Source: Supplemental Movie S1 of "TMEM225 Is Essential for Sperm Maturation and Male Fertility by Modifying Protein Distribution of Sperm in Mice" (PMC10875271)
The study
The authors made Tmem225 knockout mice (C57BL/6) with CRISPR/Cas9 and compared their testes, epididymides and sperm with those of heterozygous control mice. TMEM225 is a four-pass transmembrane protein found in testis and sperm.

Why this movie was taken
It is one of a pair, knockout and heterozygous control, recorded to assess sperm motility. This file is the knockout. The cauda epididymis (the last part of the epididymis, where sperm are stored) was placed in human tubal fluid medium, sperm were allowed to swim out for 15 min at 37 °C, and the supernatant was examined. Single panel; apparently plain transmitted light with no fluorescent marker, so colour carries no information. Frame interval and scale are not stated; there is no printed clock or scale bar. The file has many repeated frames (about 30 distinct).

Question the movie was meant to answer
How do cauda sperm from mice lacking TMEM225 behave in medium, in terms of movement, compared with control sperm?

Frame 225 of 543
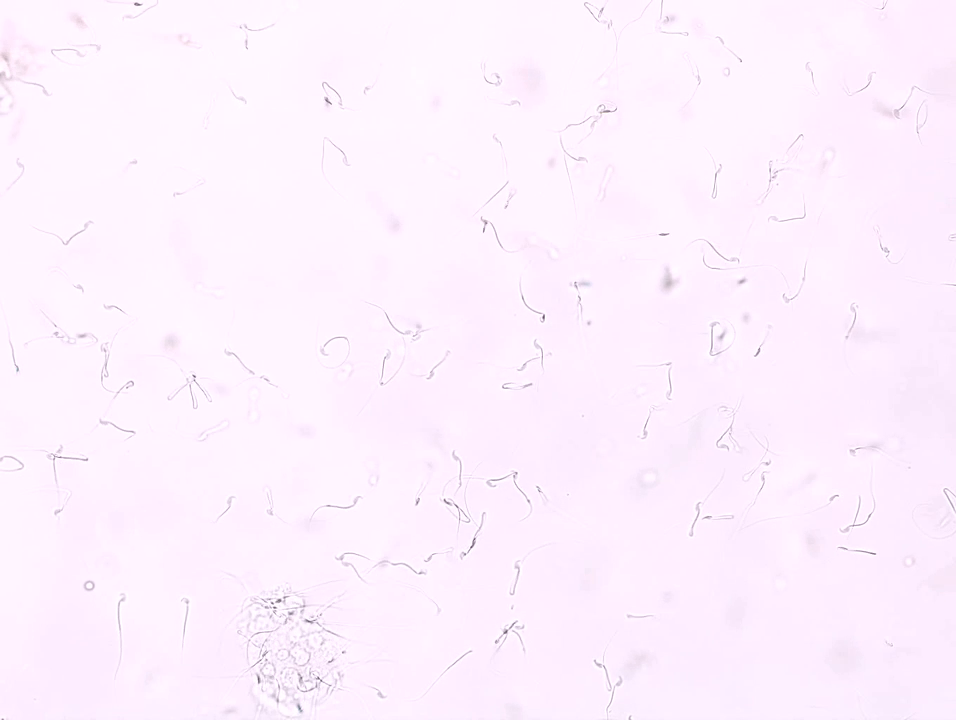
These are mouse sperm that have swum or drifted out of the cauda epididymis, each with a hooked head, a thicker, mitochondria-packed midpiece and a long, thin principal piece. In normal sperm, dynein motors slide the axoneme's microtubule doublets to bend the flagellum. The ability to swim forward is acquired during epididymal transit, and bicarbonate and calcium in medium such as HTF then stimulate the beat. The experiment asks whether sperm lacking TMEM225 can do this; other work links the protein to the sperm phosphatase PP1γ2, a brake on motility.

Many of these sperm have abnormally shaped tails. Some flagella are sharply angled, apparently near the midpiece–principal piece junction, others fold back into hairpins beside the head, and a few curl into loops. Straighter or gently curved cells lie among them, so the defect is not uniform. Such angulation often reflects poor volume regulation as sperm pass from concentrated cauda fluid into more dilute medium, so faulty epididymal maturation is a plausible guess; a weak junction or handling damage could look similar. Some sperm cling together or to a clump of round cells, probably shed epithelium. A single frame cannot separate a beating bend from a fixed one, so motility remains open.

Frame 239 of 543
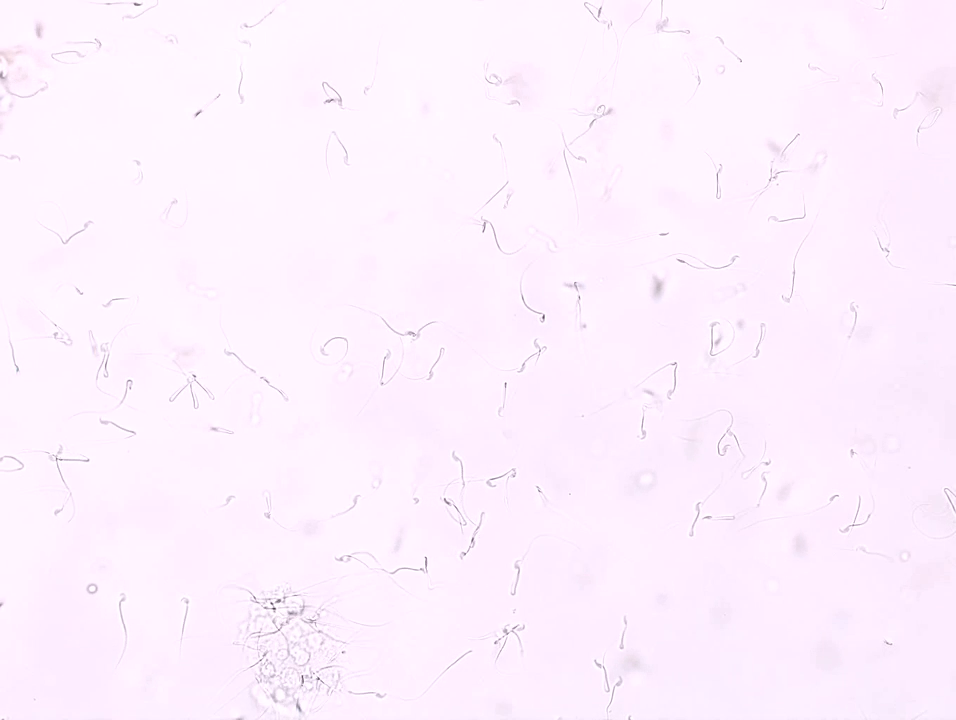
The axonemes of many knockout sperm are working: their dyneins still slide doublets and bend the tail, but in many cells this yields little forward travel. One sperm keeps its head in almost the same place while its tail swings from a high arch to a shallow S-shaped curve, and a neighbour's flagellum changes from curved to extended. Both are beating on the spot, probably with heads stuck to the glass.

Tail angulation persists through this. Several L-, V- and hairpin-shaped cells keep their form, so those bends are not phases of a beat. In one angled cell the principal piece swings about a lasting kink, suggesting a flexible hinge that would misdirect thrust.

Not every cell is stuck. Below and to the right of the T-shaped pair, a hairpin sperm seen nearly edge-on advances about half the length of its head and midpiece with the fold in front, its thin tail trailing back past the head. A free round particle beside it drifts slowly the opposite way, so this cell probably swims, backward. Stuck sperm cannot report flow, and other arrivals or departures may still be drift. Without the control, sticking cannot be blamed on TMEM225 loss.

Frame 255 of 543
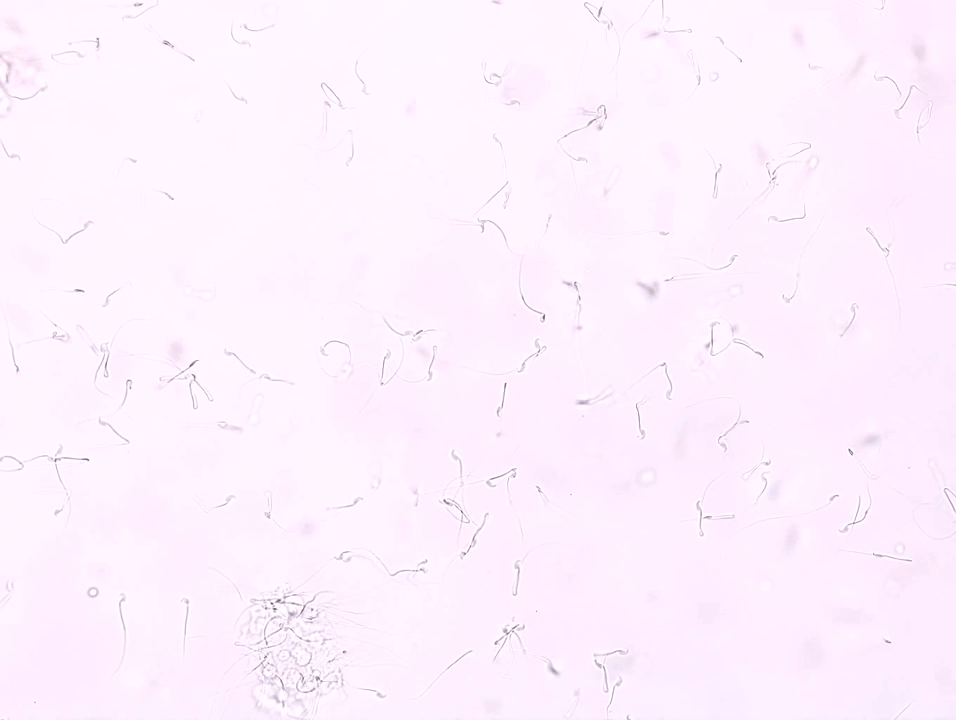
The knockout sperm keep generating bends, but much of that work turns or waves the cell rather than clearly carrying it forward. In one attached sperm, the midpiece goes from tightly curved to nearly straight and reorients the hooked head, while the principal piece stays arched nearby. Dynein-driven sliding therefore still bends the midpiece in at least some cells, so the axoneme is not simply inactive.

The folding is separate from this beating. A V-shaped cell holds its sharp angle while its thin distal tail shifts, and a neighbouring hairpin is almost unchanged. Beside the looped tail, a hairpin that had been partly edge-on turns about its fixed head until the fold points toward that neighbour, so its own flagellum probably turns it. The free folded sperm near the round particle advances again with its fold in front, while the particle drifts slowly the other way. A folded tail can therefore still give slow, backward propulsion. Two straight sperm near the epithelial clump hardly move, so an unkinked tail does not guarantee progress.

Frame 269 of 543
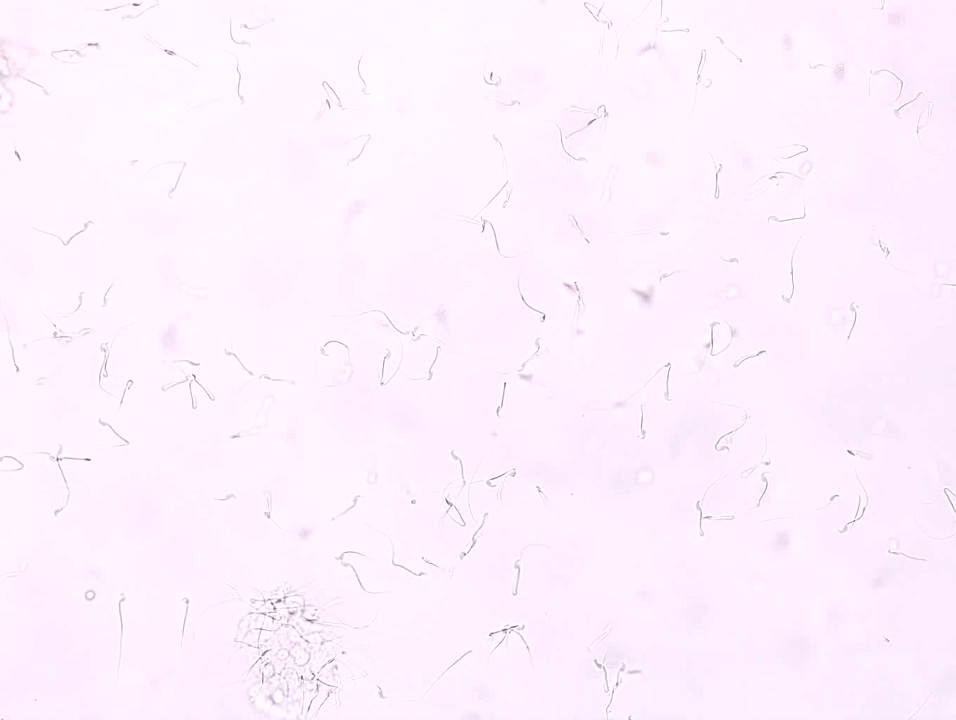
The folded knockout sperm are not all inert. The hairpin-shaped cell beside the looped tail swings its folded end through roughly 50 degrees, while the head stays almost in place and the fold stays closed. The looped cell and nearby angled cells hardly shift, so local flagellar force is more likely than flow to have turned it. That strengthens the earlier suggestion that folded cells can move actively, but here the effort ends in turning, probably about a stuck head.

Unfolded cells show the same pattern: near the epithelial clump, one sperm sweeps its tail through a wide arc with its head fixed. By contrast, two sperm joined in a T-shape keep their form, including a closed hairpin, so some folded cells produce little visible movement. An attached sperm in the upper left now shows an L-shaped bend that was end-on before; it has turned about the same head, so an apparently new shape need not be a new arrival. The free folded sperm passes the round particle, still moving fold first against its drift.

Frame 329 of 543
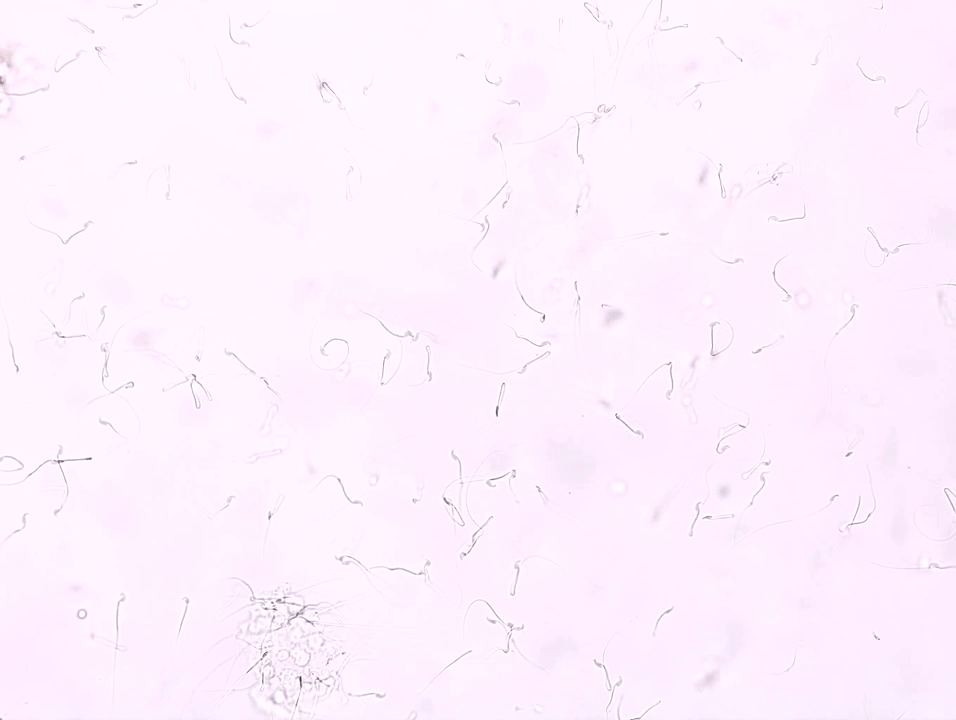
The axonemes of many knockout sperm keep bending their tails, but most of the heads that can be followed stay put. Near the looped-tail cell, one sperm goes from almost straight to a deep arc about the same head position. The hairpin beside the looped tail has turned through more than half a circle about its head, always in the same sense as before. Left of the epithelial clump, one of the two straight sperm, nearly still until now, sweeps its tail to and fro.

A folded sperm near a lasting L-shaped cell pivots by tens of degrees about its head without opening its fold. That again fits dynein force turning a sharply bent flagellum about a stuck head. In the T-shaped pair, the straighter sperm tilts while its hairpin partner stays unchanged, so they are probably touching rather than rigidly joined.

The free folded sperm continues fold first and away from the round particle, which drifts the other way, so at least one folded cell does travel. Other departures may be drift. The mixture of stable angulation and active beating suggests altered tail mechanics more than complete motor failure.

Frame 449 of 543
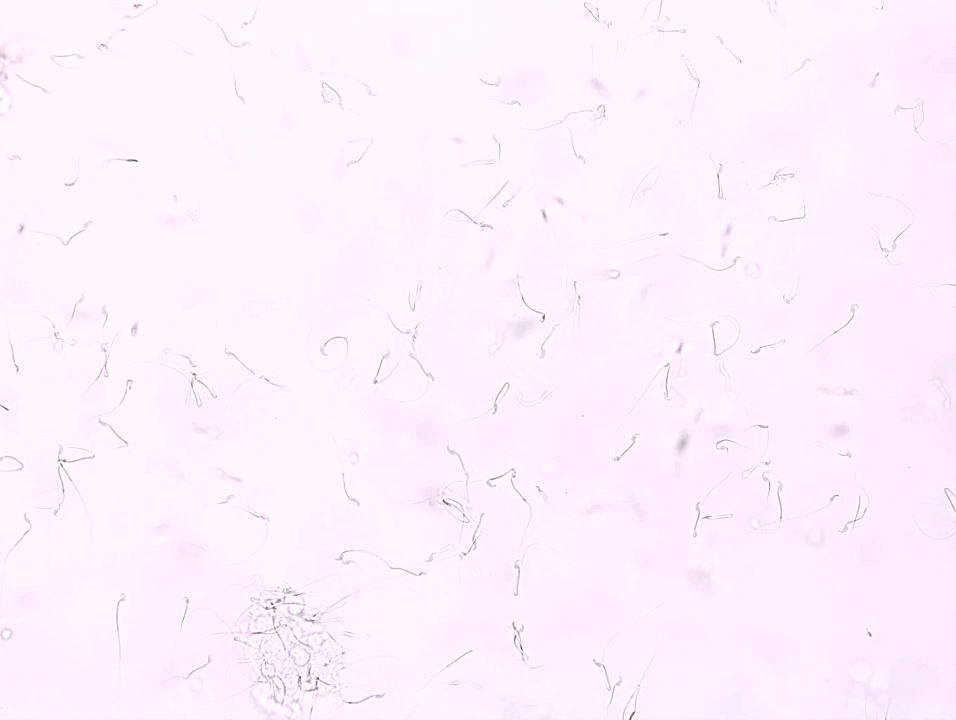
The knockout sperm still generate force, but where a head is stuck that force keeps turning the cell instead of carrying it forward. Right of centre, one sharply kinked sperm has swung its midpiece through roughly a right angle about an almost unmoved head, keeping its bend. The hairpin beside the D-shaped cell makes a full turn about its head with the fold closed. The looped, D-shaped, V-shaped and T-paired cells keep nearly the same form over this longer interval, so their angulation looks like a lasting tail shape rather than a slow beat.

A tightly closed hairpin near the centre now shows an open loop and trailing tail. A straight-looking sperm in the left-hand group likewise appears as a loop. Both probably rolled from an edge-on view, though the folds may have loosened, so some apparently straight cells could be folded too.

An unfolded sperm advances head first toward the T-pair, by more than the length of its head and midpiece, against the general drift, so forward swimming is not wholly lost. The cluster right of the epithelial clump has lost its arched sperm. The free round particle has drifted far from its place, so drift still explains some departures.

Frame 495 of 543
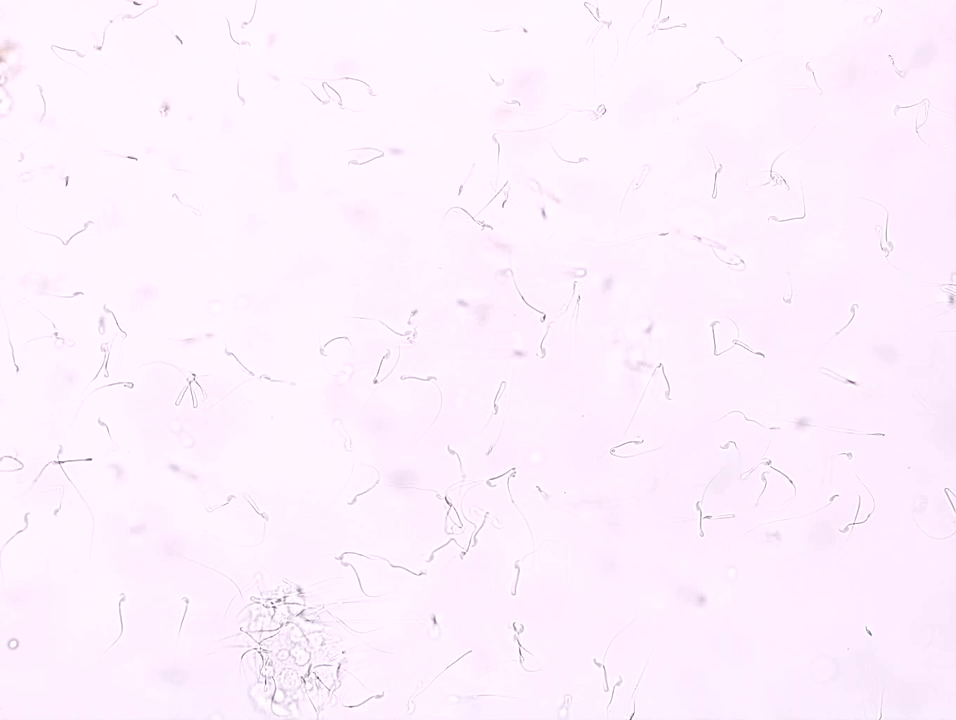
The stuck knockout sperm are still being turned by their own flagella, and their folds mostly persist as they turn. Beside the D-shaped cell, the folded sperm now points almost the opposite way about a nearly unmoved head, having turned gradually in the same sense as before. In the left-hand group, a sperm swings its tail sideways from a fixed head. The D-shaped, L-shaped and T-paired cells hold their angles, and the closed tail loop of the far-left cell is unchanged, as expected for lasting deformities.

The loop in the left-hand group looks like a straight rod again, supporting the idea that folded cells roll between face-on and edge-on views.

Some sperm do swim. Above the T-pair's cluster, an extended sperm arrives head first, covering more than the length of its head and midpiece in about ten frames, with its long tail trailing behind; a blurred particle beside it drifts the opposite way. Near the epithelial clump, a closed hairpin moves off with its fold in front. A folded tail therefore does not abolish propulsion, but seems to redirect it.

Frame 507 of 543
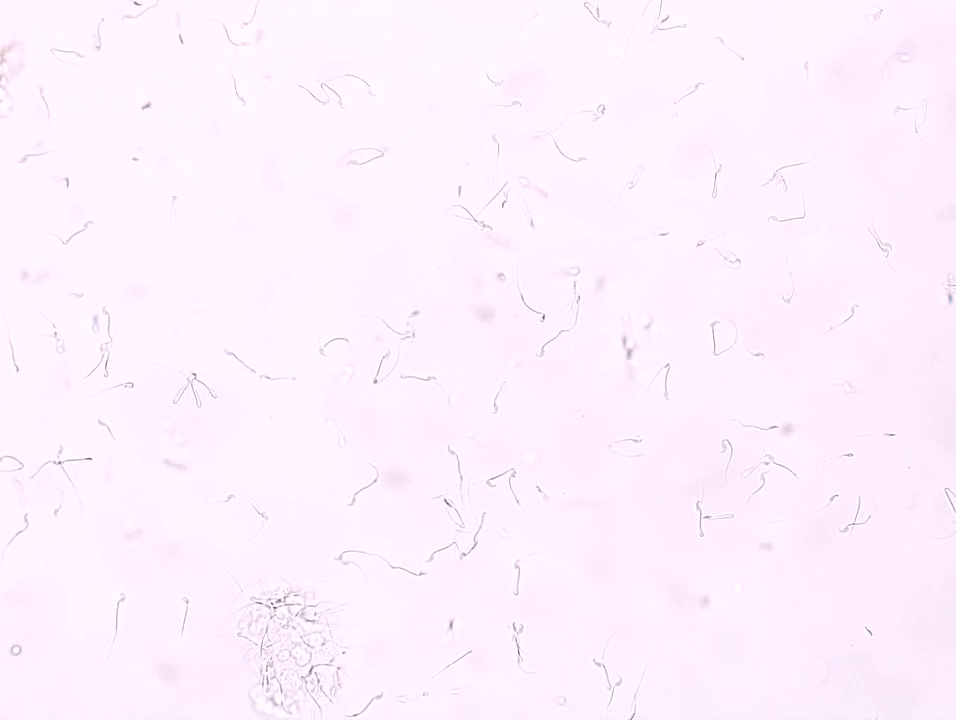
The knockout flagella keep cycling back and forth without carrying most followed heads anywhere, as expected if dyneins still drive the axoneme of an attached cell. Right of centre, the sharply kinked sperm swings its midpiece to one side and back about a fixed head. Its kink persists through the swing, so bending here is repeated and probably active, while the angle is a lasting deformity.

The folded sperm beside the D-shaped cell turns its hairpin through several orientations, then shows little more than its head. Its tail has probably tipped out of focus, so some apparent disappearances need not mean swimming away. Left of centre, folded sperm gathered at a common point, probably by their heads, spread their folds into a wider fan.

Of the two extended sperm above the T-pair's cluster, one stays attached and beats. The other, which had just swum in, pauses with its head almost in place while it changes attitude, then begins to advance again. Its swimming is therefore intermittent, perhaps through brief contact with the glass, rather than absent.

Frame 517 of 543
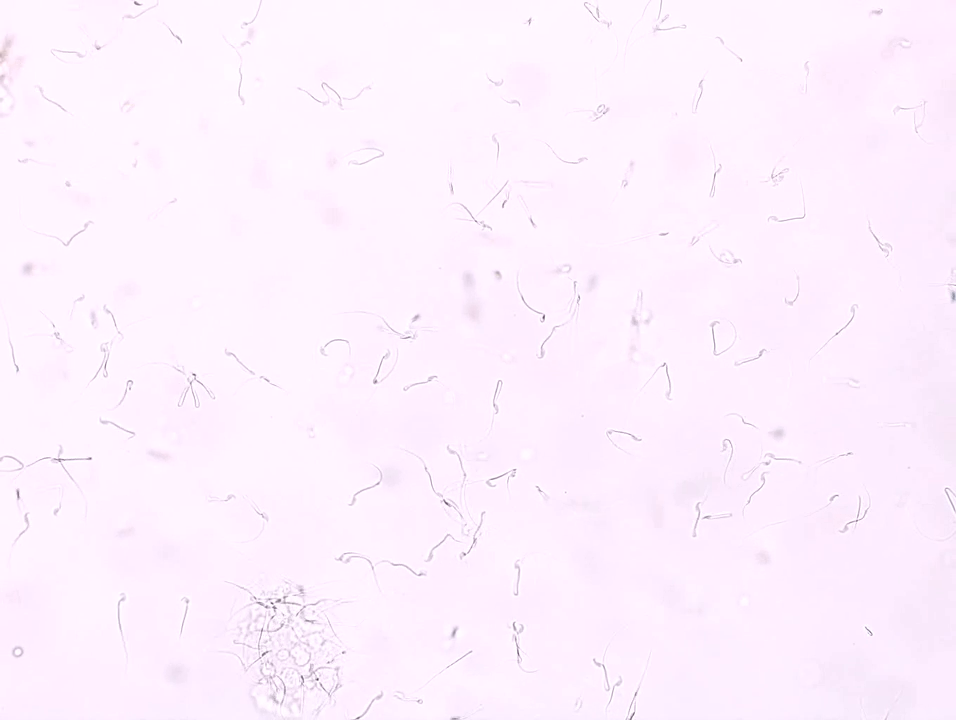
The stuck knockout sperm keep turning under flagellar force, and their folds persist as they turn. Beside the D-shaped cell, the sperm that had shown little more than its head displays a closed hairpin again, first pointing toward its neighbour and then swung further round about an almost fixed head. This supports the idea that its tail had tipped out of focus rather than straightened.

Another apparently thin, straight sperm, left of the V-shaped cell, now shows a narrow hairpin with a trailing tail, so some sperm that look straight are folded cells seen edge-on. The open hairpin above the T-pair tilts its midpiece about its head while its far bend persists, as expected if active force moves a cell that is already deformed. The D-shaped cell and T-pair barely change, and the fan of folded sperm narrows again.

These attached cells gain no visible forward travel, but the extended sperm above the T-pair's cluster does. It advances head first by about half the length of its head and midpiece, becoming paler as it leaves the focal plane. Progressive swimming thus survives in at least one knockout cell.

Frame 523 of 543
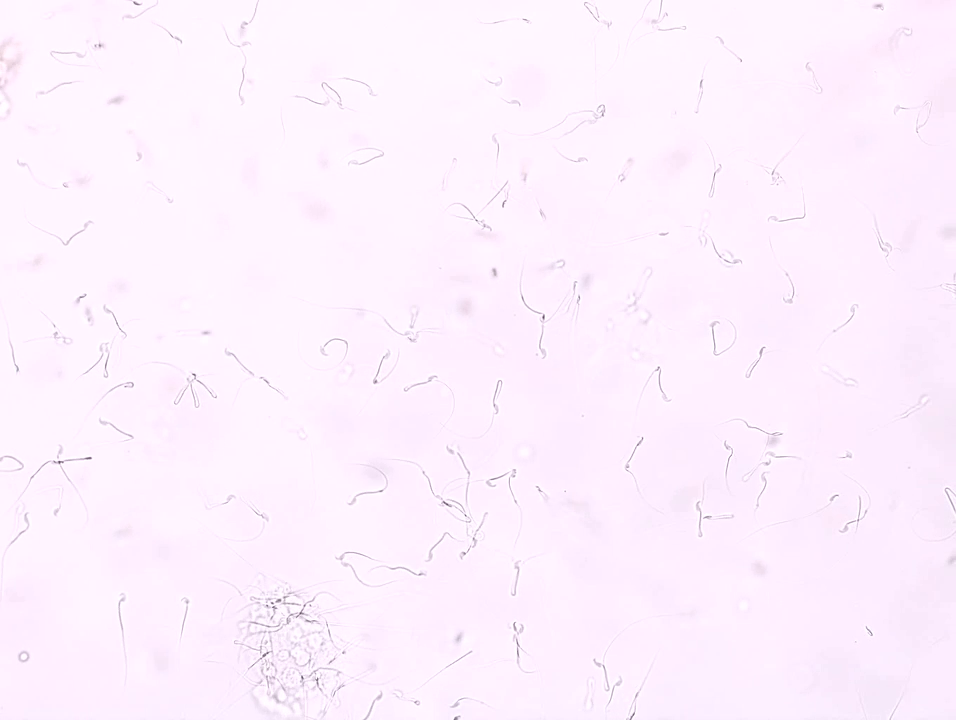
The knockout flagella keep generating force, and some of their kinks now act as hinges rather than rigid folds. Left of the T-pair's cluster, an open hairpin swings its midpiece downward by about 75 degrees around an almost fixed head, while its principal piece changes direction much less. The angle between them opens from about 35 to about 125 degrees, but the bend never disappears. A weakened or abnormally flexible midpiece–principal piece junction could produce this, although rolling could exaggerate the opening. A round, dark body sits in the crook of the kink, probably a retained cytoplasmic droplet. The V-shaped cell below the D-shaped one also swings its midpiece far to one side and back.

The hairpin beside the D-shaped cell turns repeatedly with its fold closed, so deformed tails differ in mobility. Of two paler cells, both out of focus, one only tilts. The other is the extended swimmer, which advances head first by most of the length of its head and midpiece, up and away from the T-pair. More thin principal pieces are visible only because this video frame is stored in finer detail, so the tails have not lengthened or unfolded.

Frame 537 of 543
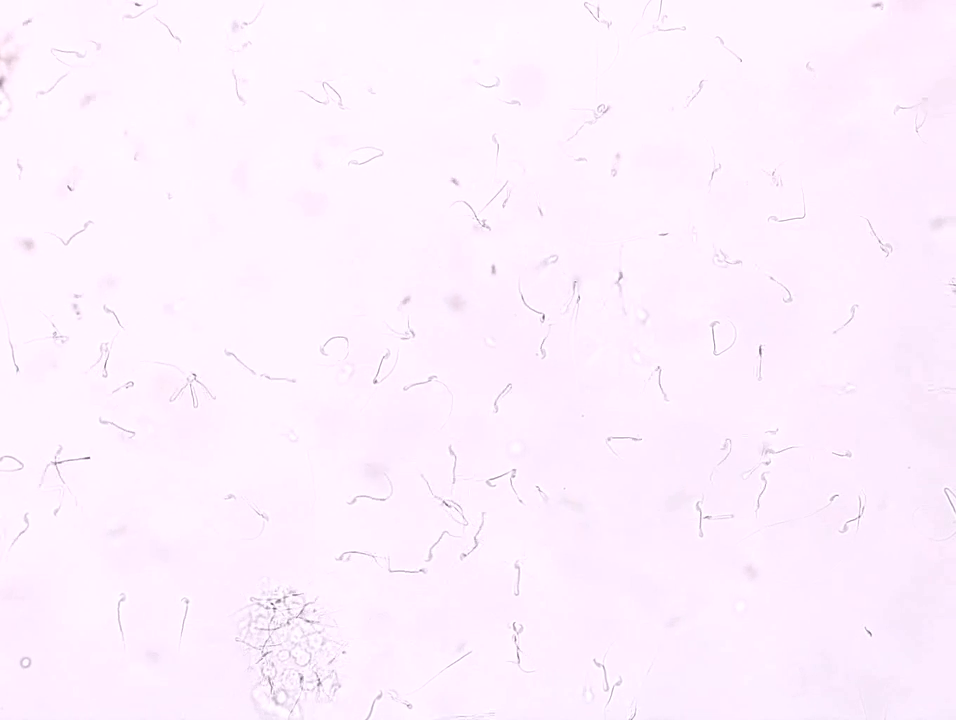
The knockout flagella are still bending attached cells, and the hinge-like kink proves reversible. Left of the T-pair's cluster, the open hairpin swings its midpiece back up by roughly 60 degrees around an almost fixed head. Its principal piece, which had trailed at a wide angle, returns to an acute angle of about 60 degrees with the midpiece. Dynein force is probably flexing a compliant midpiece–principal piece junction, although rolling may exaggerate the change. The round body, probably a cytoplasmic droplet, stays in the crook of the bend throughout.

The hairpin beside the D-shaped cell swings to and fro, ending as a straight-looking rod. It is probably closed and seen edge-on, again showing that apparent straightness can hide a fold. The D-shaped cell and T-pair keep their shape.

The two pale cells behave differently. One tilts in place. The other keeps advancing head first until it reaches the edge of the field, against the general drift, so this knockout sperm swims progressively. Many thin tails fade through video compression, not shortening.

